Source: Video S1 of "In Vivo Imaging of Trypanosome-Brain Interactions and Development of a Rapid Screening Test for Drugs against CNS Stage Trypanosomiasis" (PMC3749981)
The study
The authors infect mice with genetically modified Trypanosoma brucei brucei, the parasite used to model sleeping sickness. They follow the infection, with or without drugs, by whole-animal bioluminescence imaging and by multi-photon microscopy of the brain surface.

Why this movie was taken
It is an early-infection recording that also serves as a check on the surgical preparation. An anaesthetised CD-1 mouse, 3 days after infection with T. brucei Lister 427 expressing mCherry (red), is imaged through parietal skull thinned but not removed. Blood plasma is labelled green with injected 70 kD fluorescein-dextran. The field includes a meningeal blood vessel. In a related movie collagen of the dura also appears green by second harmonic generation; this is not stated for this one. Single panel, excitation 1050 nm, frame width 68 µm. 24 frames; the printed clock runs from 0 to about 18 s, so roughly 0.8 s apart; the caption says real time. No drug is mentioned.

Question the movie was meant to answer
Where are the trypanosomes relative to the blood vessels at this time after infection in this preparation, and how do they move?

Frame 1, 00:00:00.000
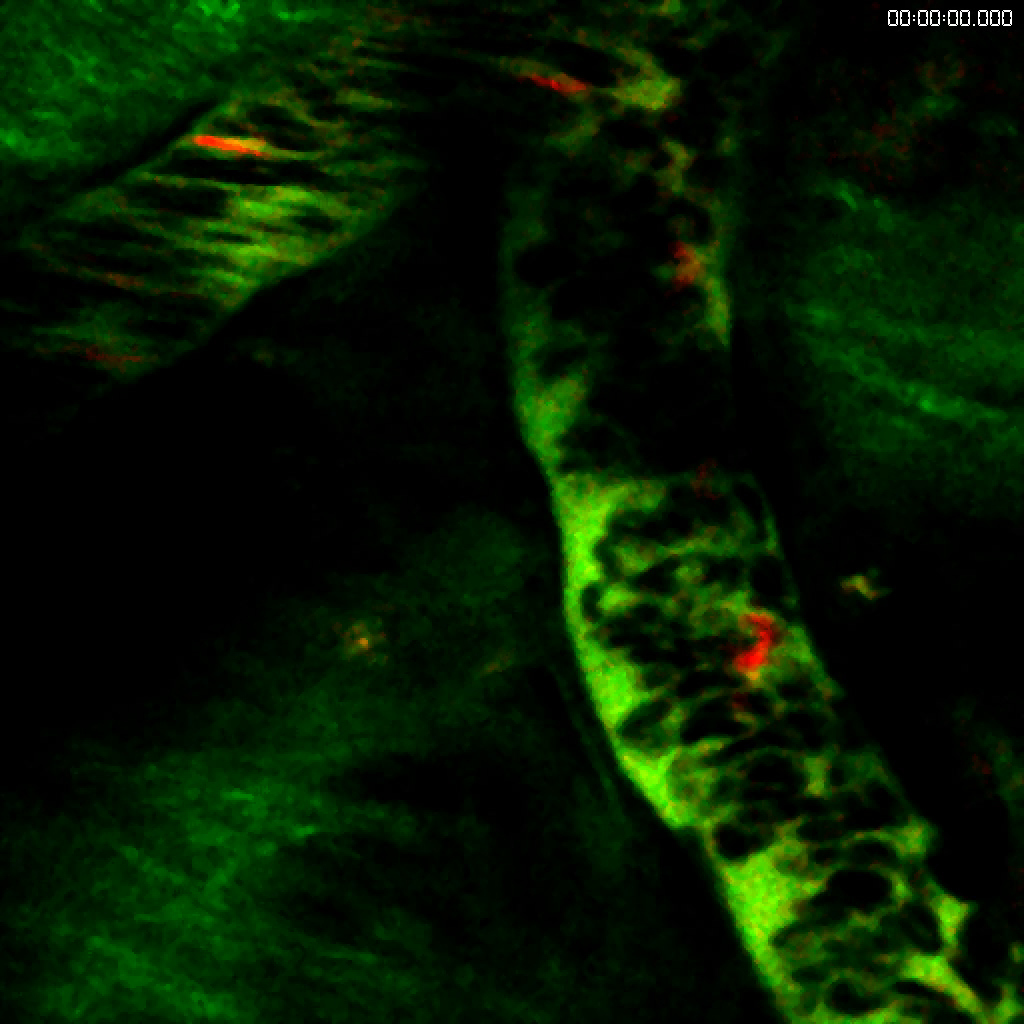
Three days into infection, the trypanosomes that can be identified with confidence are in the blood, sharing a meningeal vessel with densely packed red cells. *T. brucei* is an extracellular flagellate: its flagellum, attached along the body, drives a wriggling swim, while blood flow can carry it much faster than it swims. In other work, parasites also leave vessels and enter the meninges and brain, so the test here is whether any lie beyond the wall this early, and whether thinned skull leaves the vessel undisturbed.

The dextran-filled plasma outlines red cells as dark, dye-excluding shapes and forms a cell-poor layer along one wall of the vessel, which is roughly 15 µm wide. The sharp plasma boundary gives no sign of gross leakage. One strongly mCherry-positive, bent parasite lies among the red cells near the opposite wall; only part of its body is probably in the optical plane. In the joining branch, blood cells and mCherry signals are drawn into streaks, which suggests faster flow smeared by scanning, so their shapes cannot be read as posture. The fibrous signal outside is probably dural collagen. The few small extravascular spots carry both signals and may be autofluorescent or dextran-loaded host cells; they are not convincing parasites.

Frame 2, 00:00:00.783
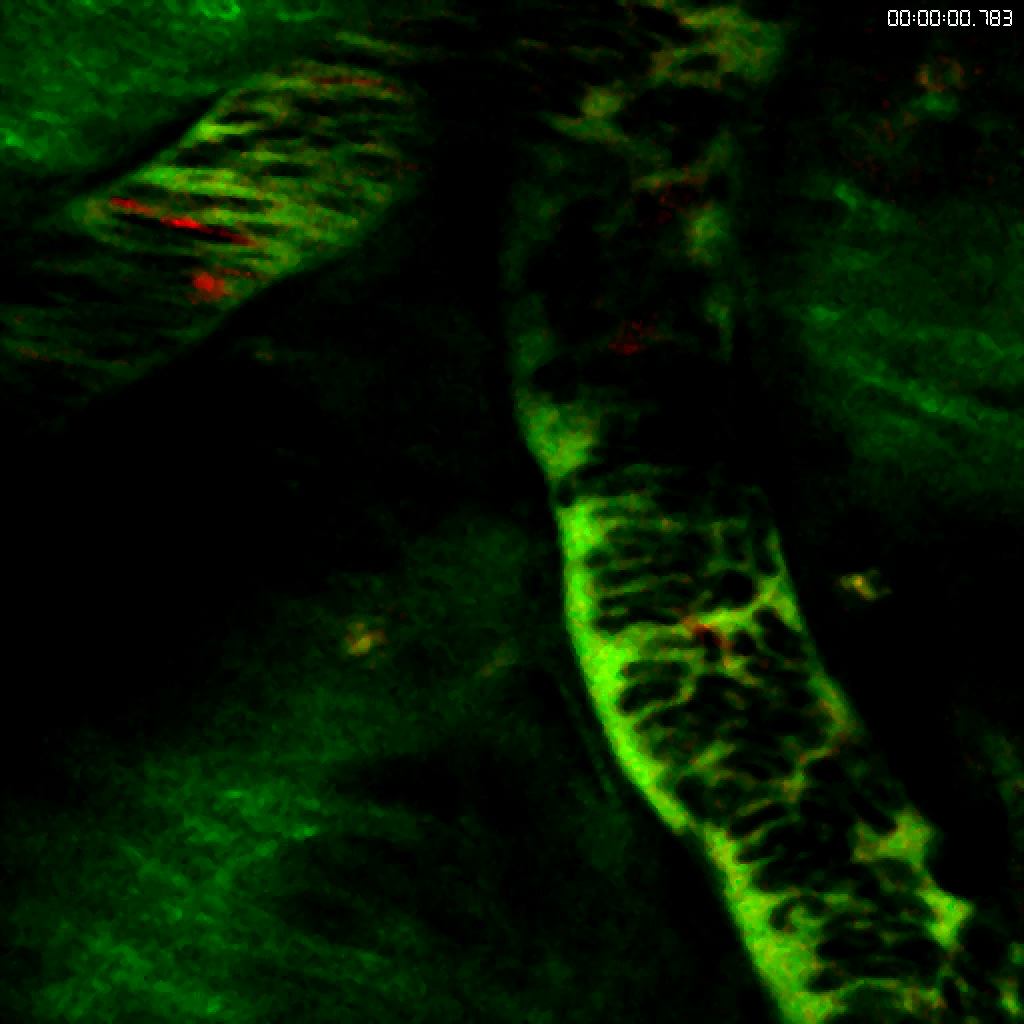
Blood kept flowing through both vessels, carrying parasites along with the red cells. Within 0.78 s the red-cell arrangement in the main vessel became unrecognisable, and the bright, bent trypanosome near the wall was no longer there. A fainter mCherry signal now lies among red cells nearer mid-lumen; it could be the same parasite partly out of the optical plane or a new arrival, so it gives no swimming track. In the branch, different mCherry streaks have replaced the earlier ones, fitting continued fast transit.

The red cells now look thinner and more stacked across the vessel, perhaps because of cell packing, though movement during scanning can also compress their shapes. The cell-poor plasma layer persists along the same wall while its neighbours change, so it is probably maintained by flow. The vessel outline holds, with no new dextran outside. The two clearest extravascular spots kept their place and shape, which argues further against freely swimming parasites there.

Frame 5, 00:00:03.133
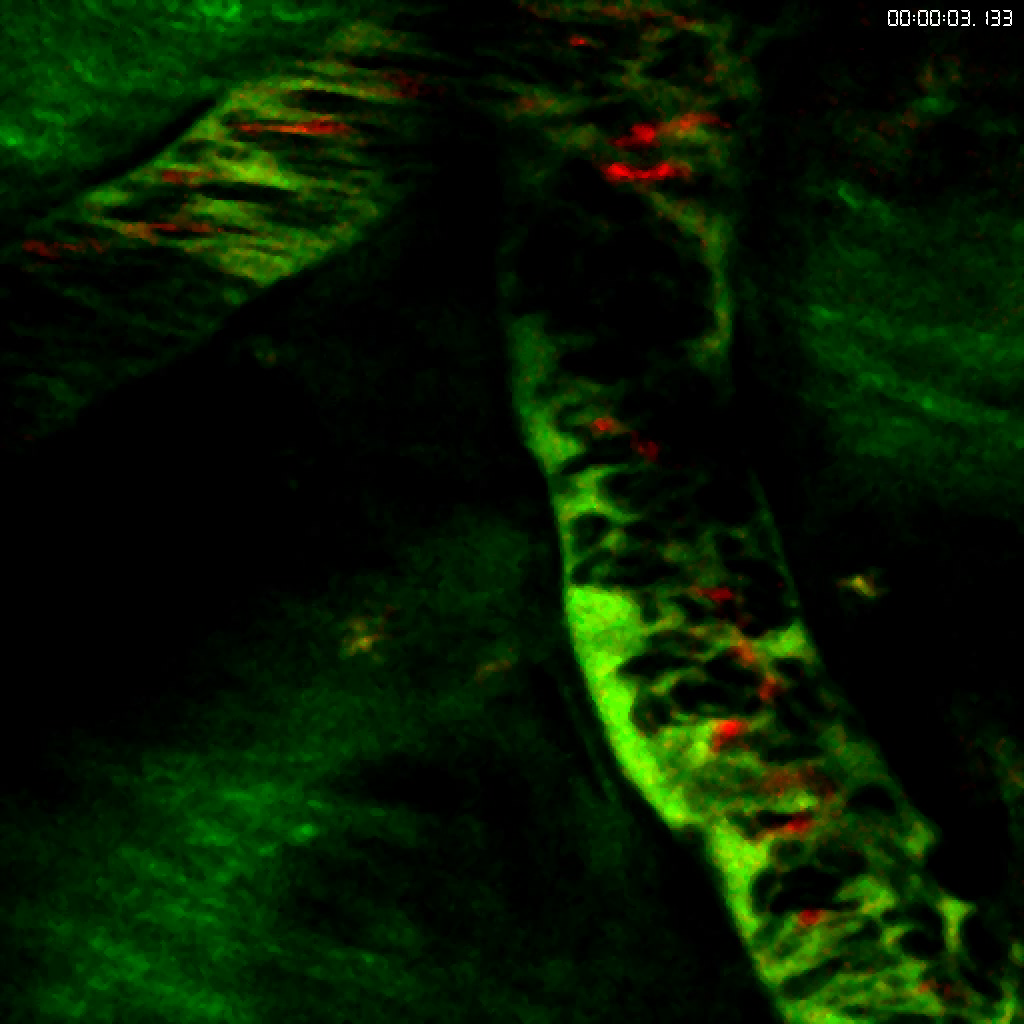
Blood in the main vessel is moving toward the junction, and it has carried a cluster of trypanosomes into view. Between 2.35 and 3.13 s the red-cell pattern shifted about 24 µm in that direction, roughly 30 µm/s. Faint mCherry pieces just below the junction were probably carried into it, where bright bodies now lie, while new parasites fill the main vessel behind them, mostly in gaps between red cells. The number of parasites is uncertain, because a single long, undulating body can cross the optical plane at several points. Red cells and parasites shifting together fits transport by flow, though the flagella may still be beating.

The parasites remain mainly in the red-cell core, leaving the plasma layer nearly clear. That layer bulges where cells are locally sparse, so its width probably follows passing gaps in the cell column. The neat red-cell stacking has given way to rounder, irregular profiles, so it was transient. Branch streaks keep being replaced. No convincing parasite has appeared outside the vessels, and plasma remains confined.

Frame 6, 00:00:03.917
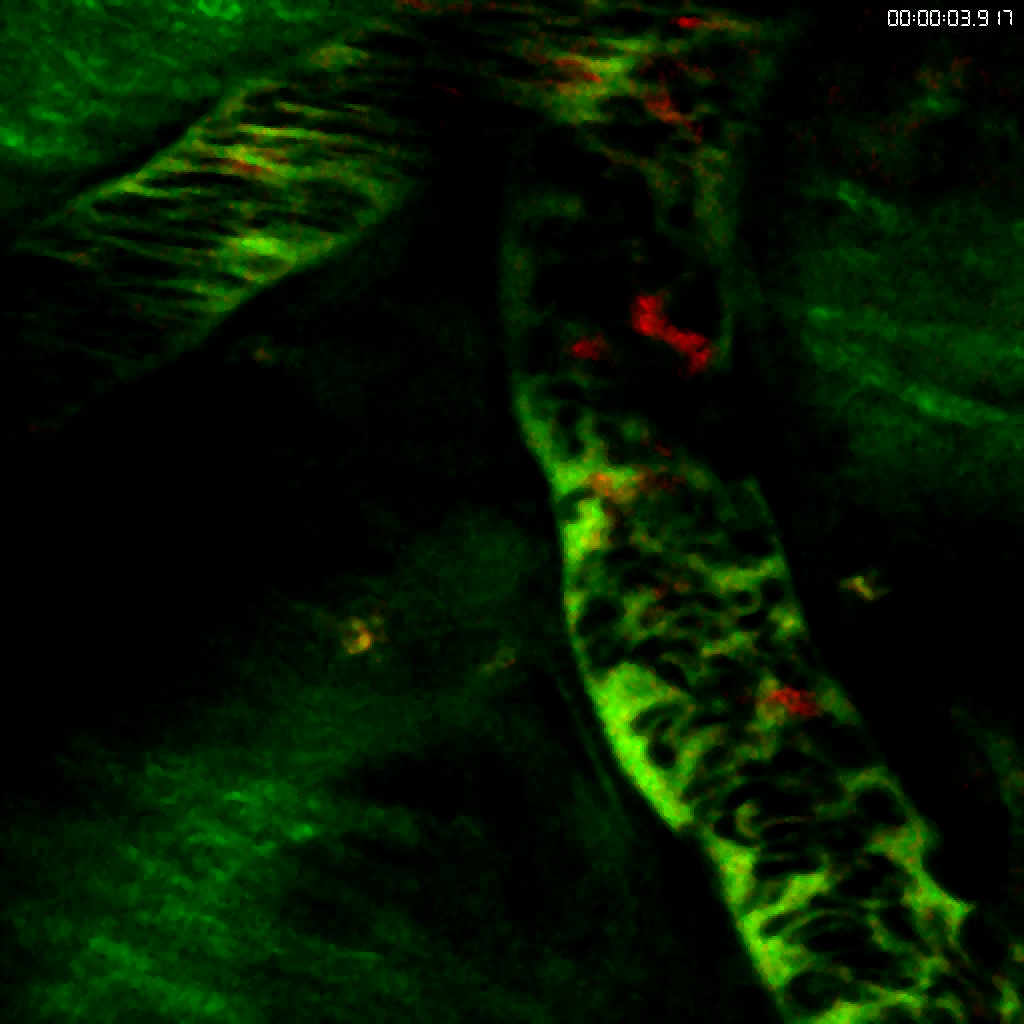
The trypanosome cluster is travelling on toward the junction with the blood around it, rather than being held at the wall. The red-cell pattern has again moved about 25 µm along the main vessel in 0.78 s. A bright, bent parasite now lies below the junction, with about 7 µm of its body in the optical plane, where signals from the middle of the cluster should have been carried, so it is probably one of them. Dimmer signals in the upper main vessel probably come from the cluster's rear. Only one compact mCherry signal follows clearly in the lower stretch, so few new parasites have entered behind. Plasma is nearly invisible around the bent parasite, perhaps because packed red cells exclude the dextran there.

The plasma layer is again thickest at the bend, on the junction side of the small step in the wall, while its neighbouring cells have changed. Local vessel shape therefore probably helps set its width as well as passing gaps in the cell column. The spots outside the vessel remain in place, and plasma stays confined.

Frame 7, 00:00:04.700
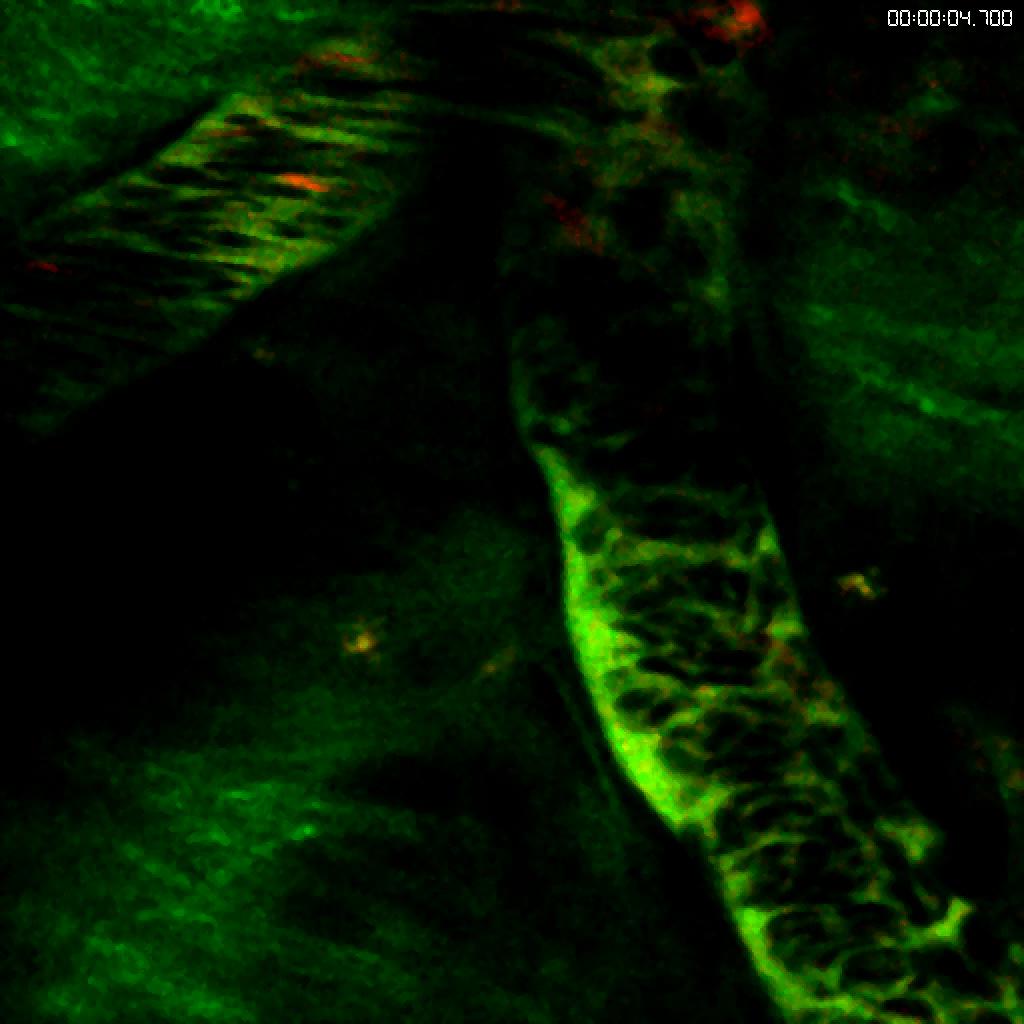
Flow has carried the trypanosome cluster past the junction, and few parasites have followed. The red-cell pattern moved a further 23 µm or so toward the junction, so the bright body at its upper edge is probably the bent parasite from below it, and a dim signal just below may be another member of the group. The compact parasite further down should now lie in the dim stretch below the junction but cannot be made out. None was lastingly attached. In the main vessel only faint, diffuse mCherry remains along the wall opposite the plasma layer, probably from bodies mostly outside the optical plane. A short, bright streak shows that parasites still pass through the branch.

Red cells again form thin, arched profiles across the lumen. Similar closely packed cells lay further from the junction in the previous frame, so this pattern was probably carried here. The plasma layer is nearly continuous and widest on the junction side of the wall step, supporting a role for vessel shape. Dim plasma below the junction persists despite cell turnover, so vessel depth or overlying absorption now seems likelier than cell packing. Plasma remains confined, with no convincing extravascular parasite.

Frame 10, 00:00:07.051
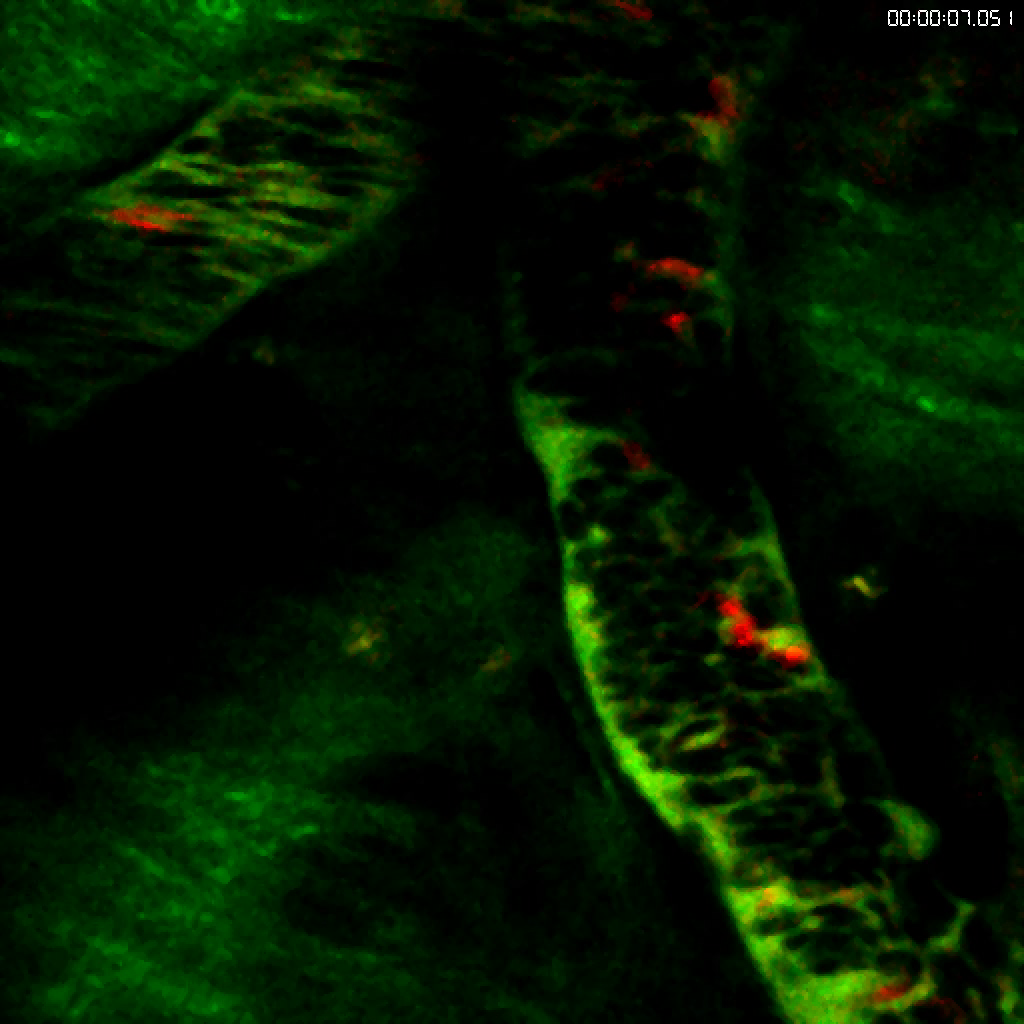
A second run of trypanosomes is being carried through the main vessel toward the junction, beginning by 5.48 s. Thin bodies first lay across the lumen, two limbs meeting at a point, which could be one sharply folded parasite or two side by side, while another bright signal was just entering at the far end. A strongly bent body, about 9 µm in focus, then appeared mid-vessel, about 21 µm from that entry point, and is probably the same parasite. By 7.05 s more have followed: one with about 8 µm in focus reaches the wall opposite the plasma layer, and signals below the junction fit those seen mid-vessel 0.78 s before. Red cells moved by about the same distance. The flexed shapes fit a flexible, flagellum-driven body, but crowding and shear could also bend it. Nothing indicates wall attachment.

The plasma layer is now thinner beside the wall step and broad nearer the junction, so passing red-cell packing sets its width as well as vessel shape. A plasma-filled recess in the opposite wall has persisted, perhaps a side-branch mouth. Plasma remains confined, with no convincing extravascular parasite.

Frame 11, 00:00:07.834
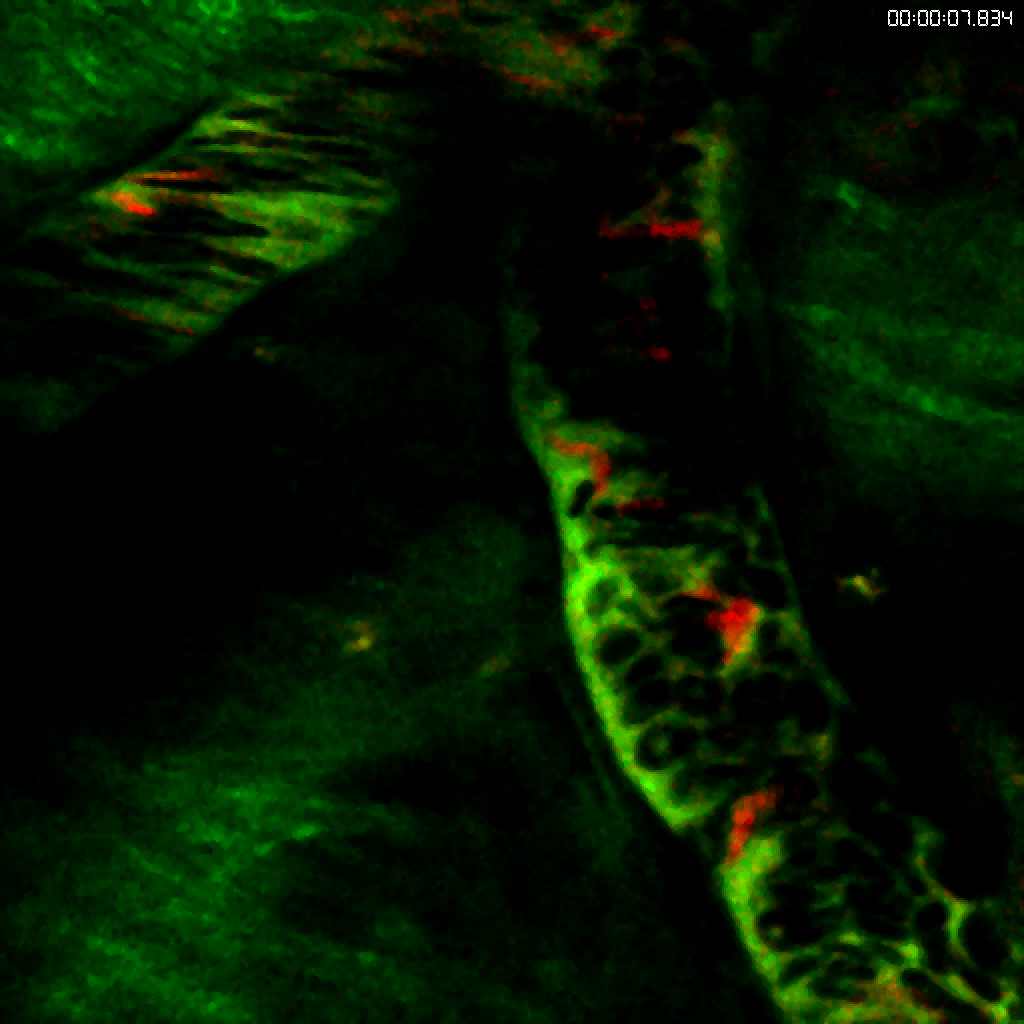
The second bout of trypanosomes is still passing toward the junction, and it now reaches the plasma layer as well as the red-cell core. One bent parasite lies in plasma below the junction, and another, about 6 µm of it in focus, sits at the wall step where the layer is interrupted. Parasites are therefore not confined to the core; swimming or displacement by crowded cells could put them there.

A folded mCherry-positive body occupies nearly the same place as the previous bright parasite, but it is probably a newcomer. The best match puts the red-cell pattern about 30 µm nearer the junction in this interval, and a thin body now lies below the junction where the earlier parasite should have arrived; the newcomer would have come from the signals at the far end. Red cells beside the plasma layer are again round and separately outlined, so looser blood is passing or flow has changed briefly.

The plasma bulb in the opposite wall has largely disappeared, so cells may now fill the recess. The outside spots hold still, with no convincing parasite or new leakage there.

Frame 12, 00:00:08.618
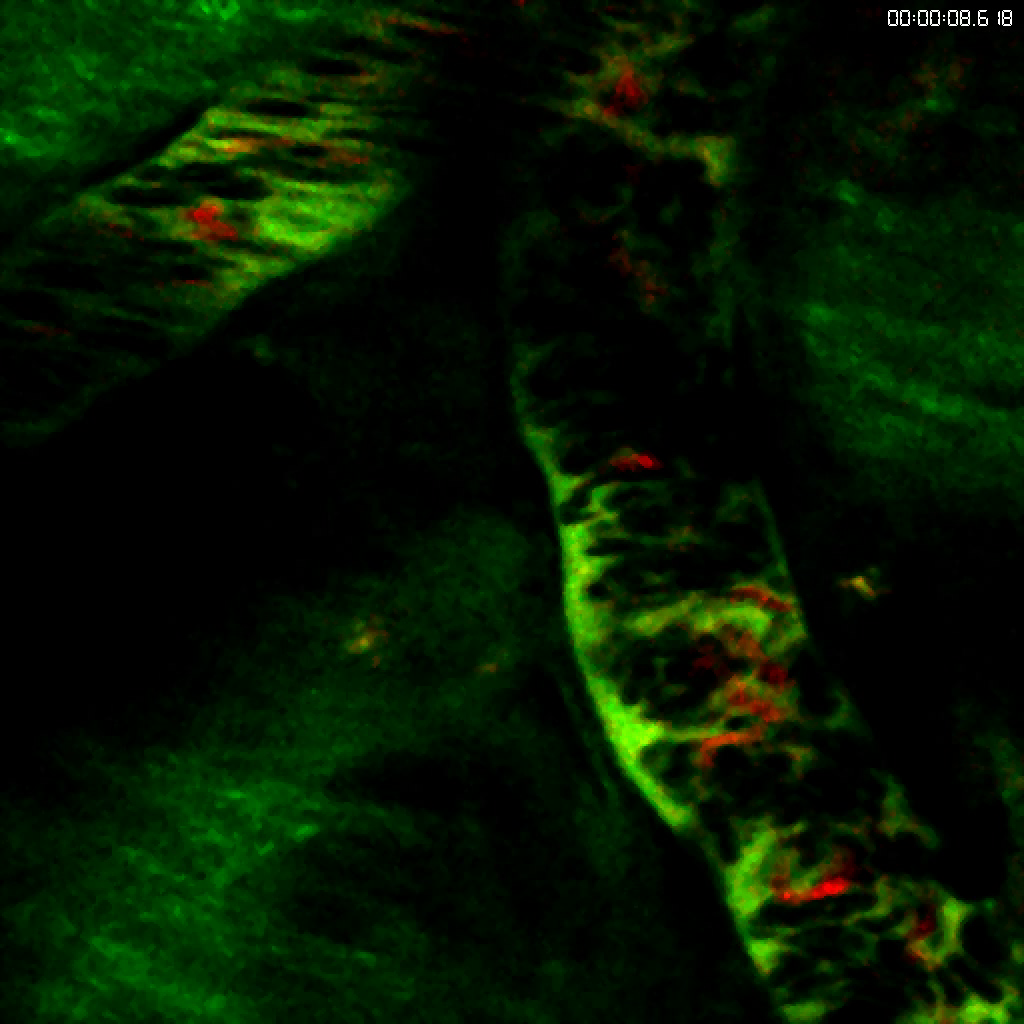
The second bout of trypanosomes is still crossing the main vessel, now led by bodies at and below the junction and followed by a tangle of dimmer limbs in plasma gaps toward the wall opposite the plasma layer. The tangle spans about 10 µm of vessel, so two or three parasites are plausible, though one long, folded body weaving through the optical plane could give much of this pattern. mCherry has appeared here in three successive frames, but blood moved 20 to 30 µm between them, so successive arrivals explain it better than one parasite lingering.

The compact parasite just below the junction lies about 24 µm from the one that sat at the wall step and is probably the same, carried along; the one in the plasma layer has probably reached the junction. Neither was stably held. The layer is still interrupted at the step without a parasite there, so local wall shape or cell packing, rather than the parasite, probably causes the break. New bright bodies have entered at the far end. Plasma remains confined, and no convincing parasite has appeared outside.

